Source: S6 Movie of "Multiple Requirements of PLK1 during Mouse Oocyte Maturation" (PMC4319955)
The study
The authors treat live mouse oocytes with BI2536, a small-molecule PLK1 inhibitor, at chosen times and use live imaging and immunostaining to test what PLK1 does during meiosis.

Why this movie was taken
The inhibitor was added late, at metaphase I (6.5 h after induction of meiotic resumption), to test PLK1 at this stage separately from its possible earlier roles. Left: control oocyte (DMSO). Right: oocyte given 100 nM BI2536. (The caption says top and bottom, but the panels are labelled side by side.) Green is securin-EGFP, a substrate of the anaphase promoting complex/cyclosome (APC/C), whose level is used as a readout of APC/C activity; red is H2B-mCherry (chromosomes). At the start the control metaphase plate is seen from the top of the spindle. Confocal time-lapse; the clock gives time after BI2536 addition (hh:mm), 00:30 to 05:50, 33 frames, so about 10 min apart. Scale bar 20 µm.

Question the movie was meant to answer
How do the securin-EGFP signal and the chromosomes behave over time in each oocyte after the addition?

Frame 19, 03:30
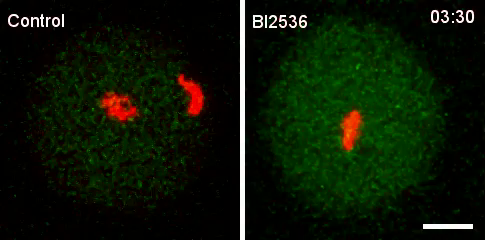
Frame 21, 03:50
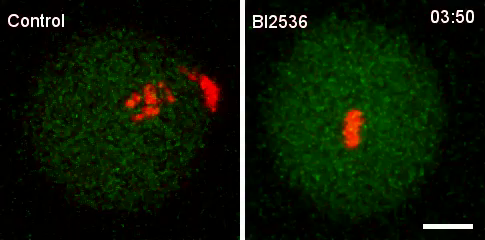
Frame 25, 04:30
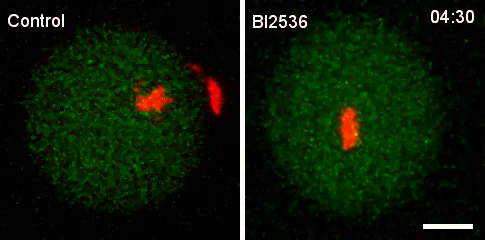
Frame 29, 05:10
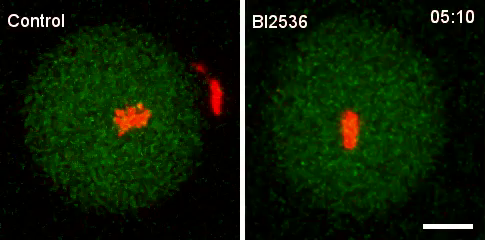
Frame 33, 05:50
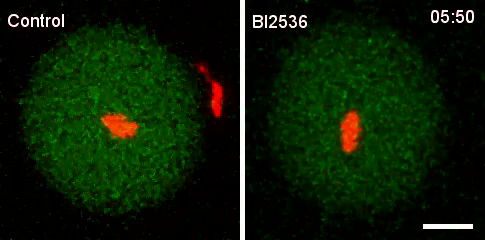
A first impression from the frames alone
The retained chromosomes make a round trip: toward the polar body site, then back to the cell centre. Seen: from 03:20 to about 04:00 the retained set moves roughly 15 µm toward the polar body side, pauses near 04:00 to 04:30, then from about 04:40 retreats a similar distance more slowly, ending near the projected cell centre about 40 µm from the polar body chromatin. The polar body chromatin hardly moves during the retreat, which argues against whole-cell rolling. Established: metaphase II spindles normally stay near the cortex, and actin-driven flow can push a spindle toward or away from it. Inference: the forces acting on the new spindle may change sign after polar body formation, for example a reversed cytoplasmic flow or lost cortical anchoring. Depth is unknown, so the spindle could still lie under the cortex above or below.

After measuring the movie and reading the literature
Egg rolls, then spindle and polar body separate
In a mouse egg that has just budded off its first polar body, the kept chromosomes seem to go toward the polar body and back, but the outward leg is mostly shared with the polar body, as if the egg rolled, and the return leg is a real parting of the two, seen in all three oocytes that could be followed, whose depth and cause were not measured.

After anaphase I the control oocyte keeps one set of chromosomes and sends the other into the first polar body. The first reader saw the kept set go toward the polar body and back to the cell centre, and suggested that forces on the new spindle change sign. Depth, flow and cortical contact, the tests that claim needs, cannot be measured here: the movie is a projection, and tracking of cytoplasmic texture in S7 failed.

The positions are right, but the two halves differ. From 03:20 to 04:00 the kept set moves 18.7 µm and the polar body chromatin 12.5 µm the same way, so the gap closes by only 7-8 µm. Before this the polar body chromatin lay inside the cell outline; afterwards it is at the rim. The simplest reading is that the oocyte rolled. From 04:20 to 05:50 the kept set moves 17.0 µm, the polar body chromatin 1.4 µm and the cell centroid about 1.6 µm; the gap grows from 23 to 40 µm. That is a real change in relative position.

It need not be a move inward. The kept set sat within 5 µm of the same projected centre from 02:30 to 03:30, just after dividing at the cortex (inference). A spindle under the upper or lower surface also projects on the centre.

The parting occurs in 3 of 3 oocytes that could be followed: this one, the S7 control (18 to 45 µm, then stable to 12 h) and the S5 reversine oocyte (18 to about 35 µm; bar taken as 20 µm, since the stated 10 µm would make the oocyte about 37 µm wide). In S7 the kept set stays 10-23 µm off the cell centre as they part. S1, S3, S4 and the S5 control are not testable.

Some results go against me. In S7 the two sets share only one direction of the outward leg. The cortical model for S6 assumes the depth it explains, and its angle is not strictly constant during the roll. The S7 set ends well inside the projected rim, so it too needs unseen depth.

I hold that rolling dominates the outward leg in S6 (75%) and that spindle and polar body then part along the surface (70%). What drives this is untested.

The paper does not discuss it in the passages searched; Figs 6C and 7C show end states. The nearest paper, PMC9820079, already states that the human spindle-polar body angle begins to grow after about two hours. What is left is a mouse time course in three oocytes. A z-stack, a zona landmark and an actin label would settle the cause.

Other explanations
(a) Spindle leaves the cortex for the true centre, through reversed flow or lost anchoring. For: final 2D position; depth unmeasured. Against: same projected position in frames 13-19 beside a forming PB; S7 set stays off-centre; MII spindles are actively held near the cortex (PMC8448345). About 20%. (b) Strict rigid rolling of oocyte plus PB for both legs. Against: on the return the PB moves 1.4 µm, the set 17 µm, and the gap nearly doubles. About 5%. (c) Stage drift, splice or tracking artefact: cell centroid moves under 3 µm across frames 18-33, PB steady. About 2%. (d) Within surface separation, either the spindle slides under the cortex, or the oocyte turns inside the zona beneath a PB held in place, or the PB slips: in S6 the PB is still in the dish frame, in S7 both move. Not told apart.

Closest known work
Nearest: PMC9820079 (opened by passages): in human oocytes with spindle and PB close together, the angle between them typically begins to increase after about two hours. Same: progressive parting after extrusion. Differs: human, clinical, no chromosome tracks, no rolling. What is left as new: a time course in 3 mouse oocytes. PMC11645447 (passages): human MII spindles at 0-180° from the PB, with deviation linked to ageing; static. PMC10936925 (passages): spindle not always aligned with PB. PMC8448345 (passages): mouse MII spindle held off-centre by actin flow, with flow inversion at anaphase II; same type of force as the first reader proposed, at another stage. PMC6168559 (anaphase I migration) and PMC9993042 (PLK1 and polarity): passages seen do not describe this. PMC3523671, tried from memory, was not in the open collection, so mouse streaming work there is unchecked.

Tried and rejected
Depth from outline radius: the fitted radius follows green brightness (73-93 px as the signal falls and recovers), so it says nothing on z. Depth from H2B brightness or edge sharpness: p95 is near display saturation, no usable trend. Block matching of S7 DIC texture to see whether cytoplasm travels with the spindle: correlations mostly 0.25-0.35 in the moving periods, no consistent motion recovered in the period when the PB moved to the rim, and patches near the spindle include chromosomes (one gave +32 px in x, close to the chromosomes' own shift), so it counts neither way. S5 positions jump because the field follows chromosomes; only gaps were used, and the S5 control ends before the return phase. The S7 cell centre was read by eye from the DIC outline.

